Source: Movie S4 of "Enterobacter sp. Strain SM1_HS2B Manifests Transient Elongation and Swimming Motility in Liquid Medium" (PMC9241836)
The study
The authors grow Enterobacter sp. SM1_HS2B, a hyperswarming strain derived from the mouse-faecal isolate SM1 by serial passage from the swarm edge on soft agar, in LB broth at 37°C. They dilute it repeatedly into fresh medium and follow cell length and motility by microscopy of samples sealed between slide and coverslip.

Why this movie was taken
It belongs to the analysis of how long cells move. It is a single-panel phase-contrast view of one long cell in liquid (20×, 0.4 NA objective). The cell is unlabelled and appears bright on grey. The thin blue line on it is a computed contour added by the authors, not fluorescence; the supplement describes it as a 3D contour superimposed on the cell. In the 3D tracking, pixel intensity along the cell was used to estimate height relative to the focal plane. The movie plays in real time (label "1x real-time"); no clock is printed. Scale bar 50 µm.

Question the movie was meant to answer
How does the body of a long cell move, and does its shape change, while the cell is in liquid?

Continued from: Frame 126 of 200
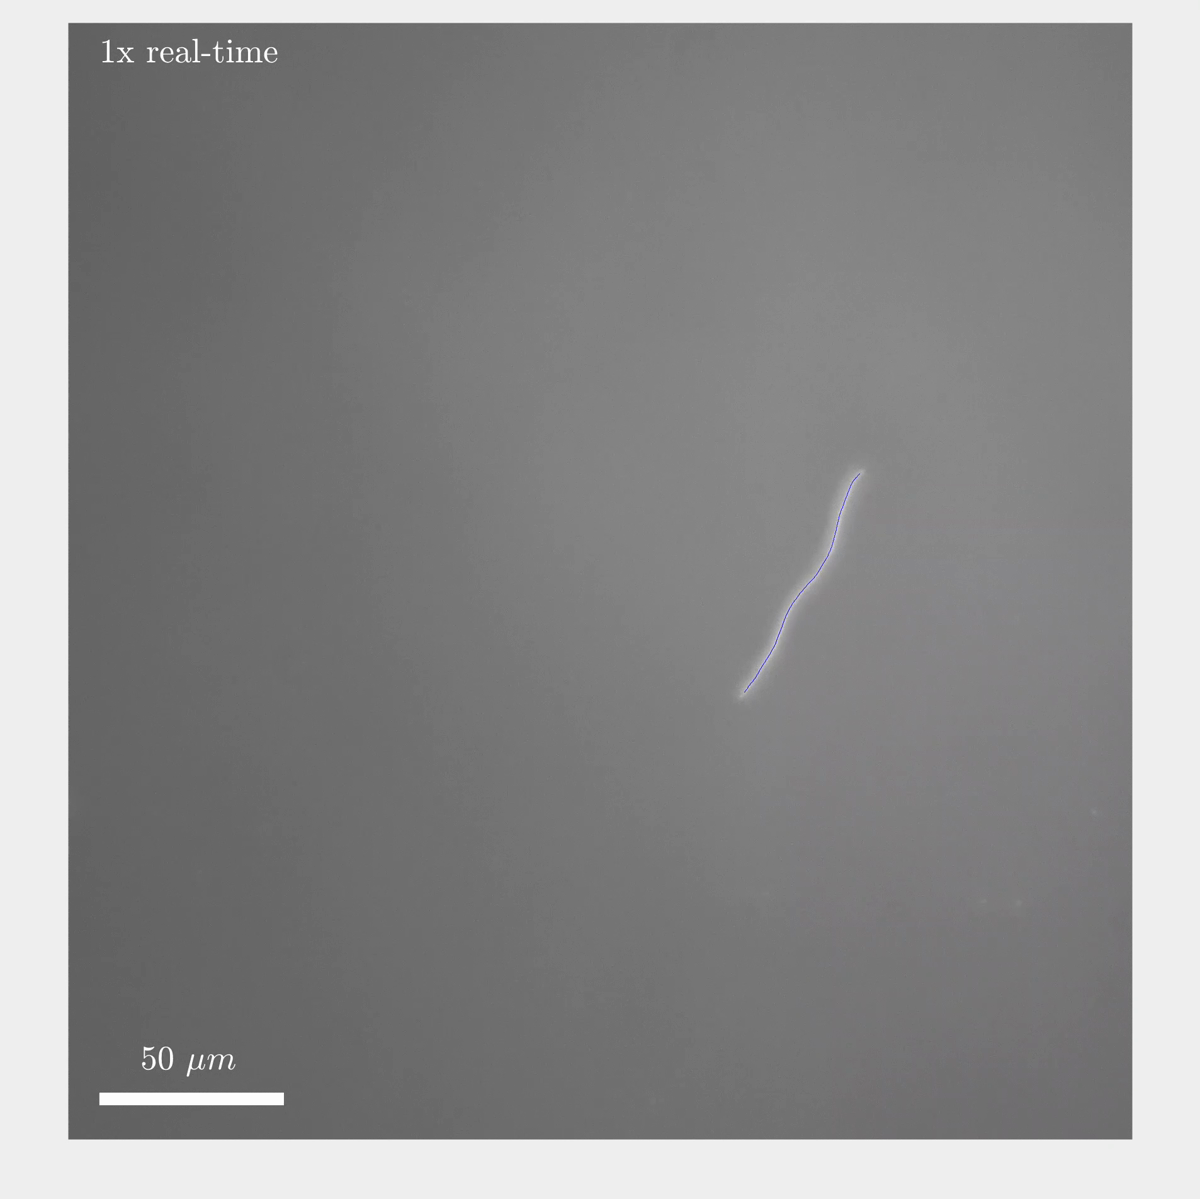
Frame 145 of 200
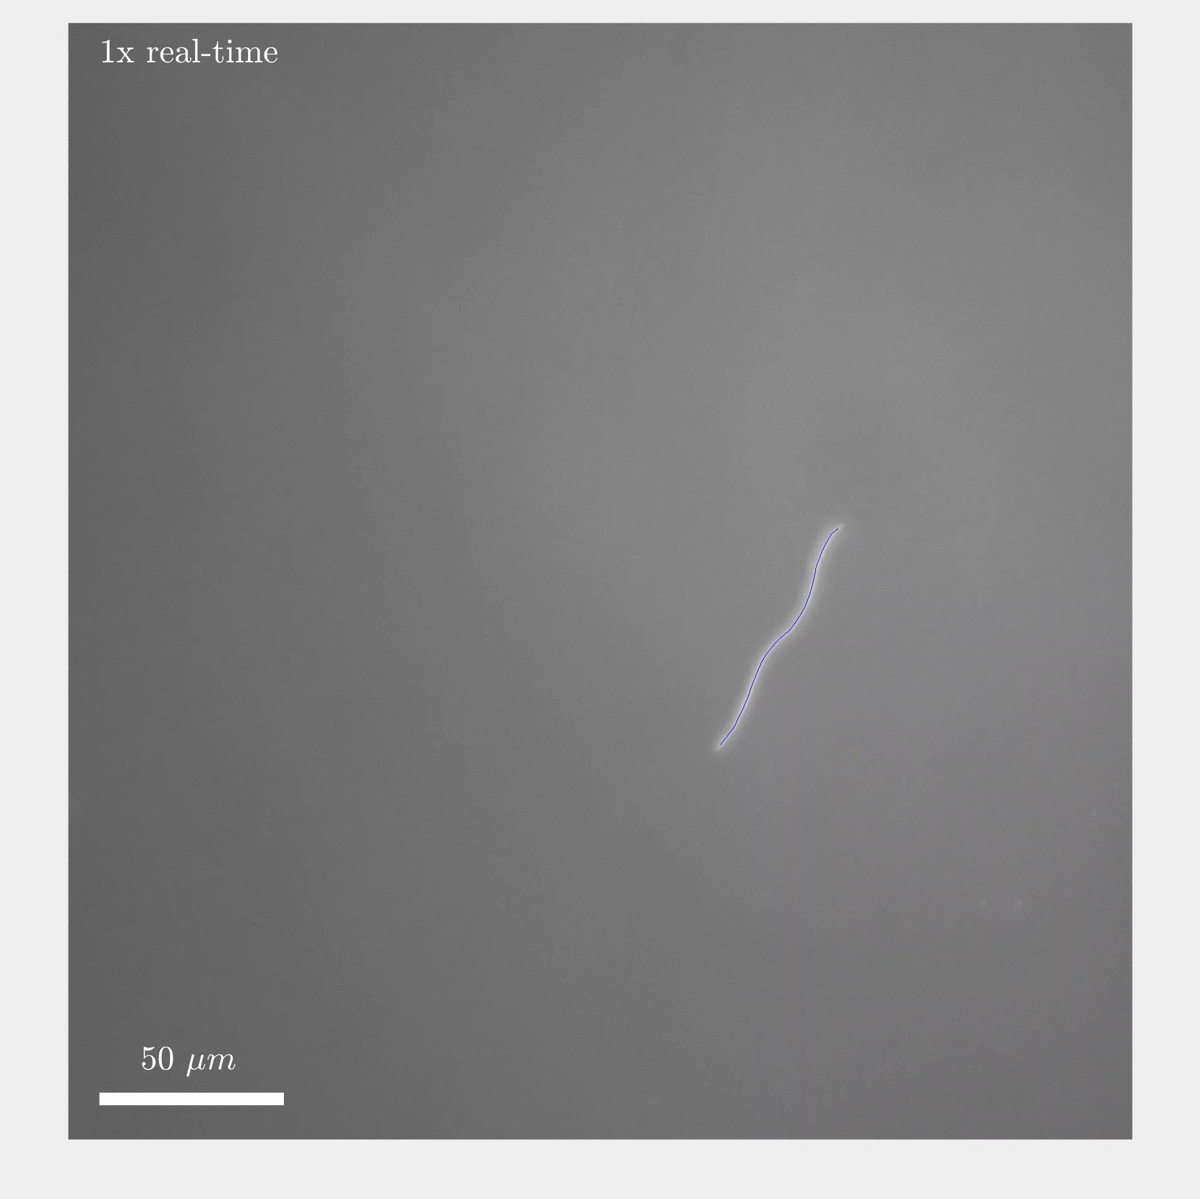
The filament rolls through about three more turns and swims on under near-constant flagellar thrust, and each turn now takes about six and a half frames. The S at frame 126 returns closely at 139, the tighter S at 132 returns at 145, and the approximate mirror image at 129 returns at 142. Each pair spans thirteen frames, or two turns, so the slow quickening of the roll continues.

The cell gains about 16 µm, nearly all along its axis, at the same pace per frame as before. Progress per turn is therefore about 5.5 µm, against 6–7 µm in the early turns. A faster roll without faster swimming suggests that the balance of torque and thrust has shifted a little. The halo also tightens over these frames, most clearly along the front half, while distant specks stay equally sharp, so the cell itself is coming nearer the focal plane. A changed height above the glass is therefore a reasonable guess for the shift; rearranged bundles are another.

Length and heading change by about 1% and 1°. This repeated return to shape fits a stiff, lastingly curved wall, but views near half a turn add nothing on handedness.

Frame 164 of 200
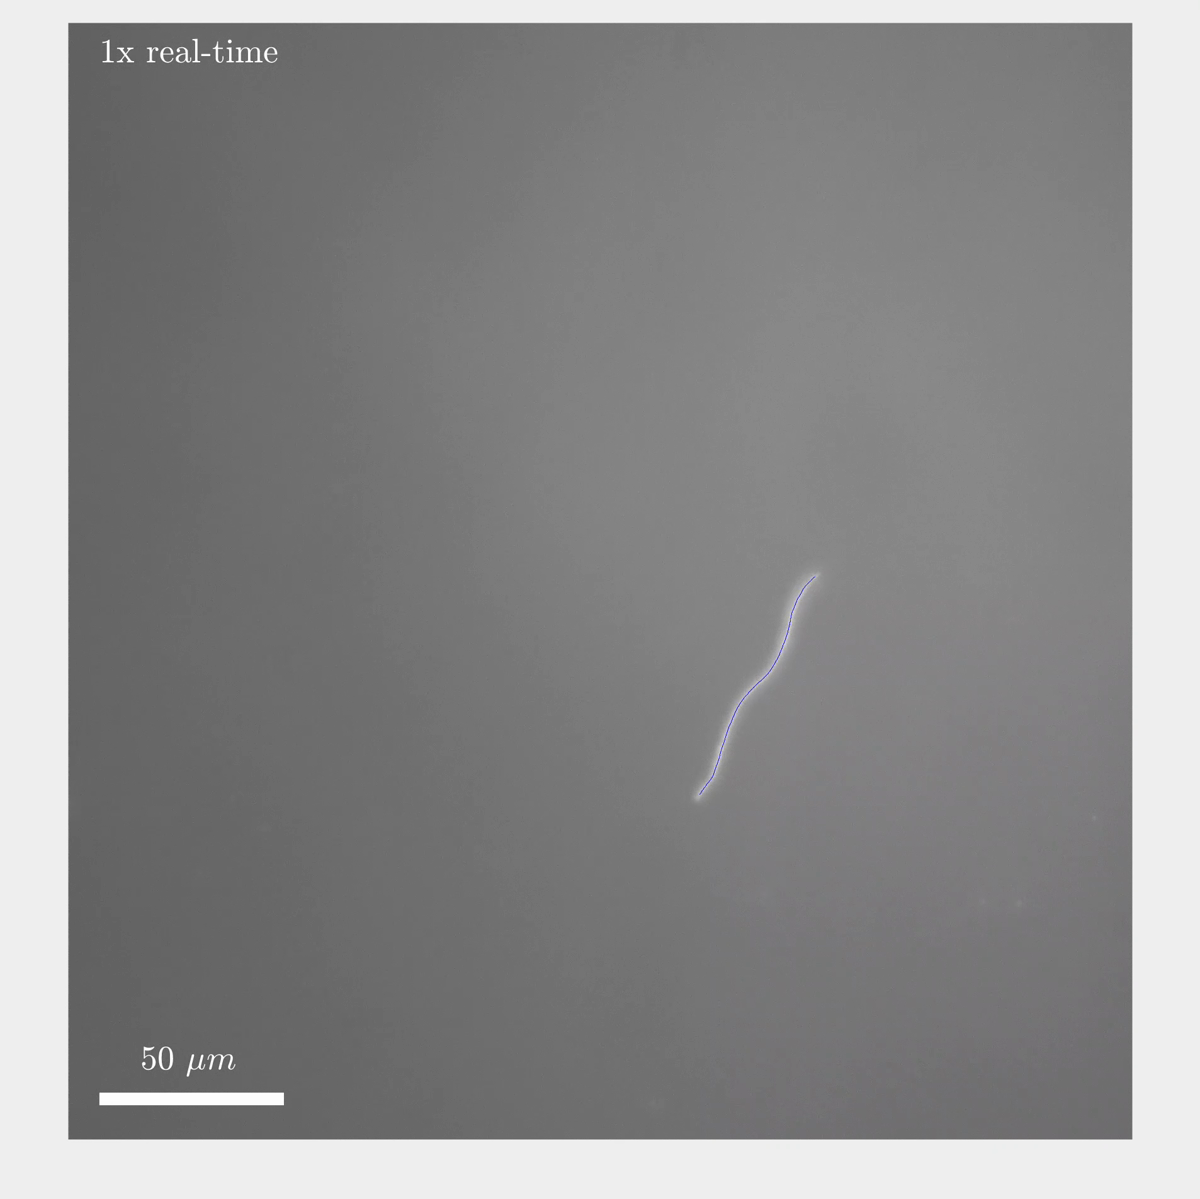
The filament rolls through almost three more turns under flagellar torque and keeps the six-and-a-half-frame rhythm, so the faster roll persists. The S at frame 145 returns at 158, its approximate mirror image at 148 returns at 161, and the later S phase at 151 returns at 164, each thirteen frames or two turns apart. Curvature survives along the whole body, as a stiff wall with lasting curvature predicts.

Swimming has slowed by up to about a tenth compared with the previous stretch, back to about the pace seen at the start. The cell gains about 14–15 µm in all, and matched phases lie 9–10 µm apart, just under 5 µm per turn against the recent 5.5 µm. A general loss of motor power should slow the roll as well, so a changed bundle arrangement or distance from the glass is likelier, though both remain guesses. The halo goes on tightening along the body, which shows that the cell's height is still changing, but not whether it is nearing or leaving a surface. Steep tilt is a poor explanation, because projected length falls only about 1%. Heading barely changes, and no stall or reversal is visible.

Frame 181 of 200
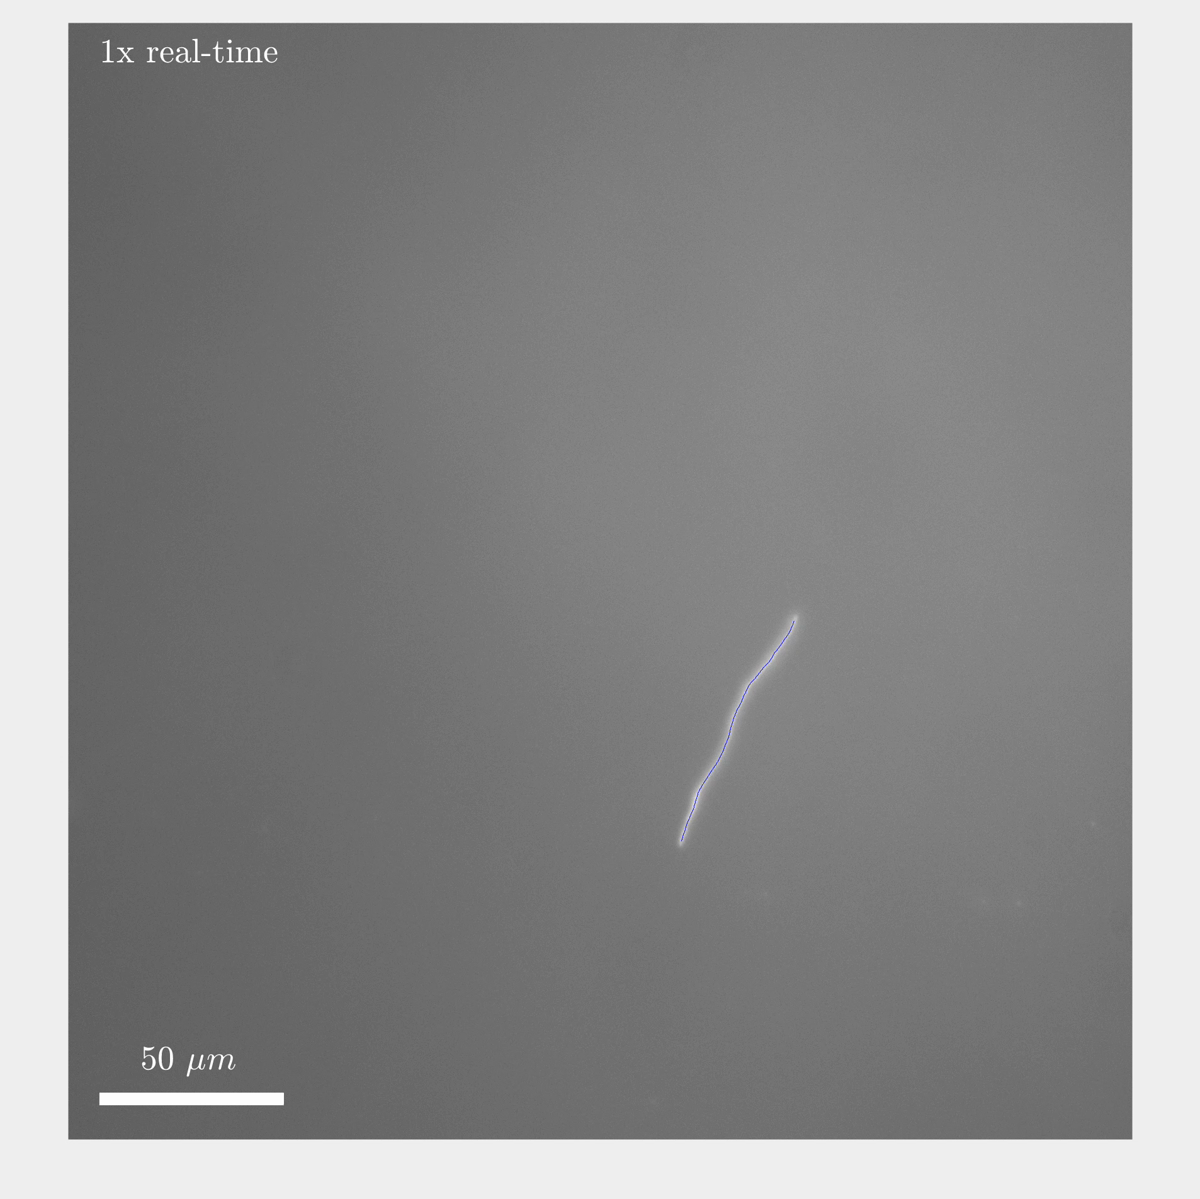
The filament rolls through roughly two and a half to three more turns while its flagella keep pushing it forward. The S at frame 164 nearly returns at 170, its approximate mirror image at 167 nearly returns at 173, and the almost straight body at 175 has a close counterpart at 181. Each pair is six frames apart and slightly imperfect, so the roll stays near six to six and a half frames per turn.

The S looks shallower by the end, but the wall need not have straightened: the cell has been caught at other roll angles, including the nearly straight phase seen in earlier turns. Some elastic flattening cannot be excluded.

The cell gains about 13 µm along its axis, or about 5 µm per turn. The possible slowing has therefore not deepened, which argues against progressive loss of motor power. Heading shifts by only about 1°, within the wobble, and no stall or reversal is visible.

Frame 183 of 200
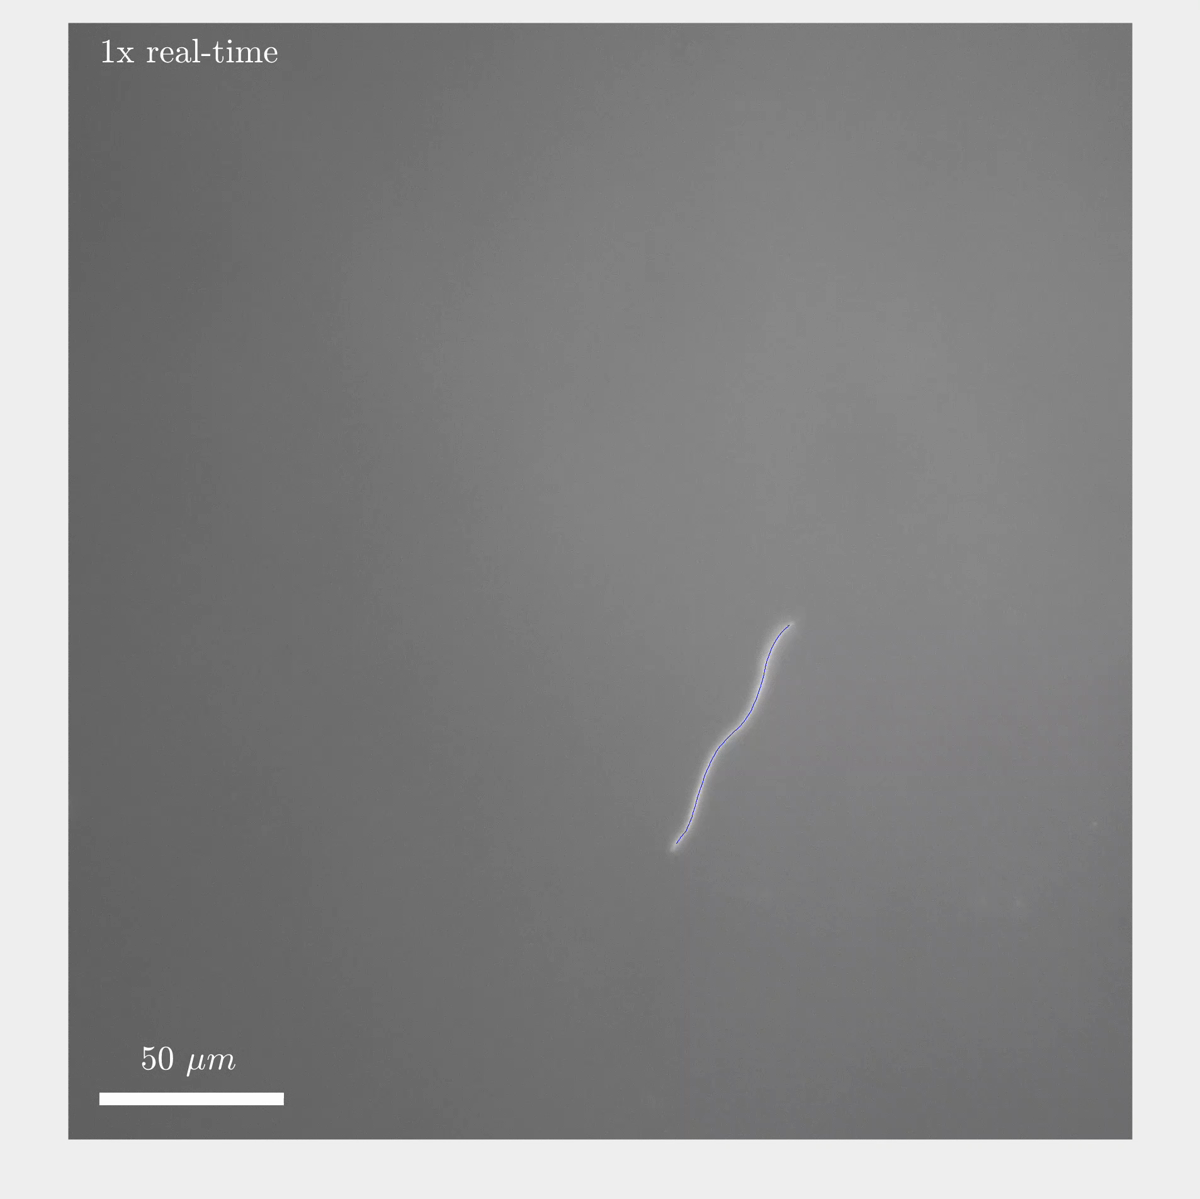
The filament rolls on by probably about a third of a turn, and its S comes back strongly, so the shallow shape at frame 181 was a roll phase and not a wall that had lost its curvature. The body goes from a weak S, through a nearly straight form with a bend behind the leading tip at frame 182, to a pronounced S at 183. This full recovery makes the elastic flattening I left open unlikely.

The bend behind the leading tip hardly shifts at first, then moves back about 10 µm toward mid-body, while another in the rear half moves nearer the trailing tip. Rearward travel at both sites, in single-frame steps, fits a twisted, irregular wall rolling in the forward-screwing sense, though a rearward body wave would look alike.

Flagella carry the cell forward just under 2 µm at about the usual pace, with heading and length nearly unchanged.

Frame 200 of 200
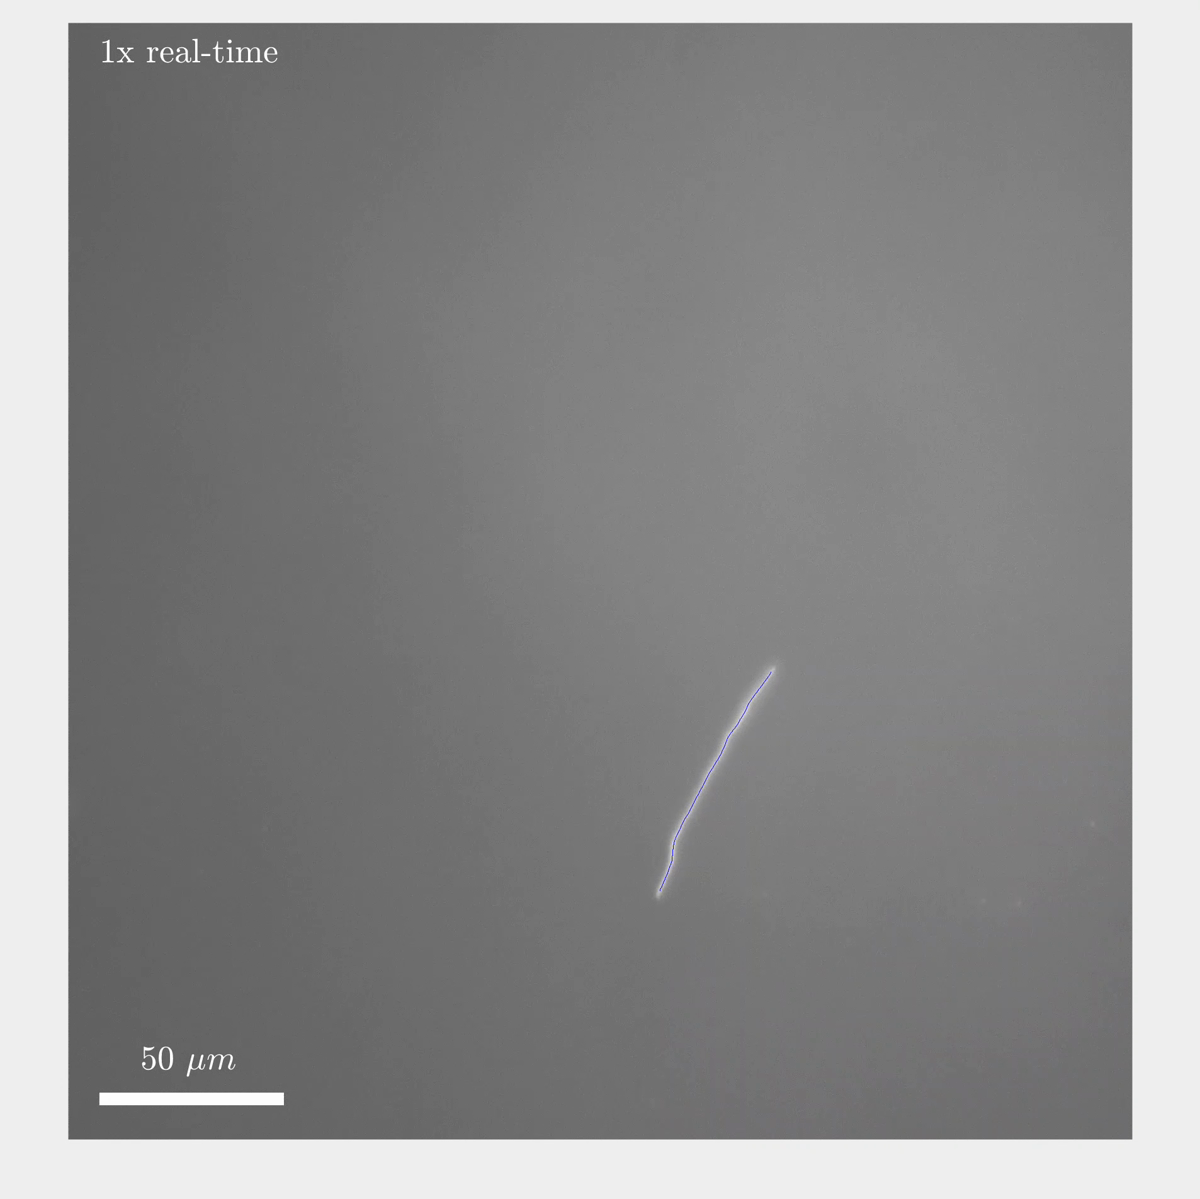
The filament completes nearly three more turns under flagellar torque and ends the movie still swimming, now on an even six-frame turn. The strong S at frame 183 returns at 189 with its approximate mirror image at 186. The almost straight body with a bend behind the leading tip returns from 191 at 197, and its reversed form from 194 at 200. The near-straight ending is therefore a roll phase.

Flagella carry the cell about 13 µm along its axis, or just under 5 µm per turn, with length and heading unchanged. The roll has quickened gradually from eight frames per turn at the start to six, while swimming rose a little in mid-movie and is now back near its first pace. Bundle rearrangement could explain this, as could the change in height that the steadily tightening halo reveals. So could undersampling: a reverse roll of nearly one turn per frame would be slowing.

Overall, this undivided cell swims more than two body lengths without a visible tumble. Its outline repeats turn after turn while the halo shows each stretch moving in depth a quarter turn out of step with its sideways swing. A stiff, curved wall turning as a unit explains this best; flat side-to-side bending does not, and only a regular three-dimensional body wave could mimic it.

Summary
This undivided *Enterobacter* filament, about 70 µm long, swims as one unit. Its unresolved flagella, probably spread along the body, supply thrust and torque; the body probably counter-rotates as viscous drag balances both. The frame rate is not stated. A sister movie's clock runs at about 35 frames per second; if this one matched it, the cell would swim at roughly 28 µm/s and roll four to six times a second, but another sister movie is slower, so this is only a guide.

The outline changes by frame 2, and forward motion is clear by frame 7. The same end leads to frame 200, covering about 160 µm, or 2.4 body lengths, at roughly 0.8 µm per frame. The cell shows no stall, reversal or tumble, and its length and heading hardly change. The path lies some 4–5° off the body axis, because a small sideways drift adds up, mostly in the first half.

A strong S, a near-straight form and a mirror-image S recur through about 29 apparent turns. The period shortens smoothly, from about eight frames at first to seven around frames 92–126 and six by 183–200. The cell gains about 6–7 µm per apparent turn early and just under 5 µm late, far less than its bend spacing. Its halo narrows as the movie goes on, most clearly in the second half, so its height relative to the focal plane changes. No division or growth is visible.

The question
The movie largely answers this. It clearly shows that the long cell translates lengthwise as a whole: compare frames 1, 38, 88, 126 and 200. It also shows that the projected shape changes all the time, from S (1, 88, 126) to nearly straight (38, 200).

The body itself probably does not deform much. Close repeats at 126 and 139, 132 and 145, and 183 and 189, with both ends swinging together, favour a stiff, curved, twisted body rolling as a unit. The halo along the cell broadens and tightens once per turn, a quarter turn out of step with the sideways displacement, so each stretch also moves in depth. That argues against flat, side-to-side undulation, and the authors' caption likewise reads the motion as rigid-body rotation. A regular three-dimensional body wave could still mimic the outline. Handedness stays open, because the halo alone does not say which way is up.

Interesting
1. The filament seems to have lasting three-dimensional curvature. Uneven or twisted wall growth, or earlier confinement, could have set it. I am fairly confident of the curvature but not its origin. Image paralysed or deflagellated filaments in depth, then label new peptidoglycan with fluorescent D-amino acids.

2. The apparent roll quickens by about a third, yet swimming speed only rises and falls by about a tenth and ends near where it began. Bundles may have rearranged, or the cell's distance from the glass may have changed; the narrowing halo shows a height change but not its effect. A sister movie shows a long cell changing shape in place before it begins to advance, which its caption calls self-rotation, so roll and thrust can come apart. The trend is clear but its reading is not, because undersampling could turn a slowing roll into an apparent quickening. Film faster, with labelled flagella and measured height.

3. The cell keeps one direction without tumbling. Many flagella may average out clockwise switching, length may resist turning, or switching may be suppressed. Cells from swarms of several species tumble less (PMC7298715), and elongated variants of the related *Enterobacter* SM3 make longer runs with smaller turns (PMC13754173). The steadiness is clear in this one cell; the cause is a guess. Compare short and long cells and *cheY* mutants, tracking labelled bundles for longer.

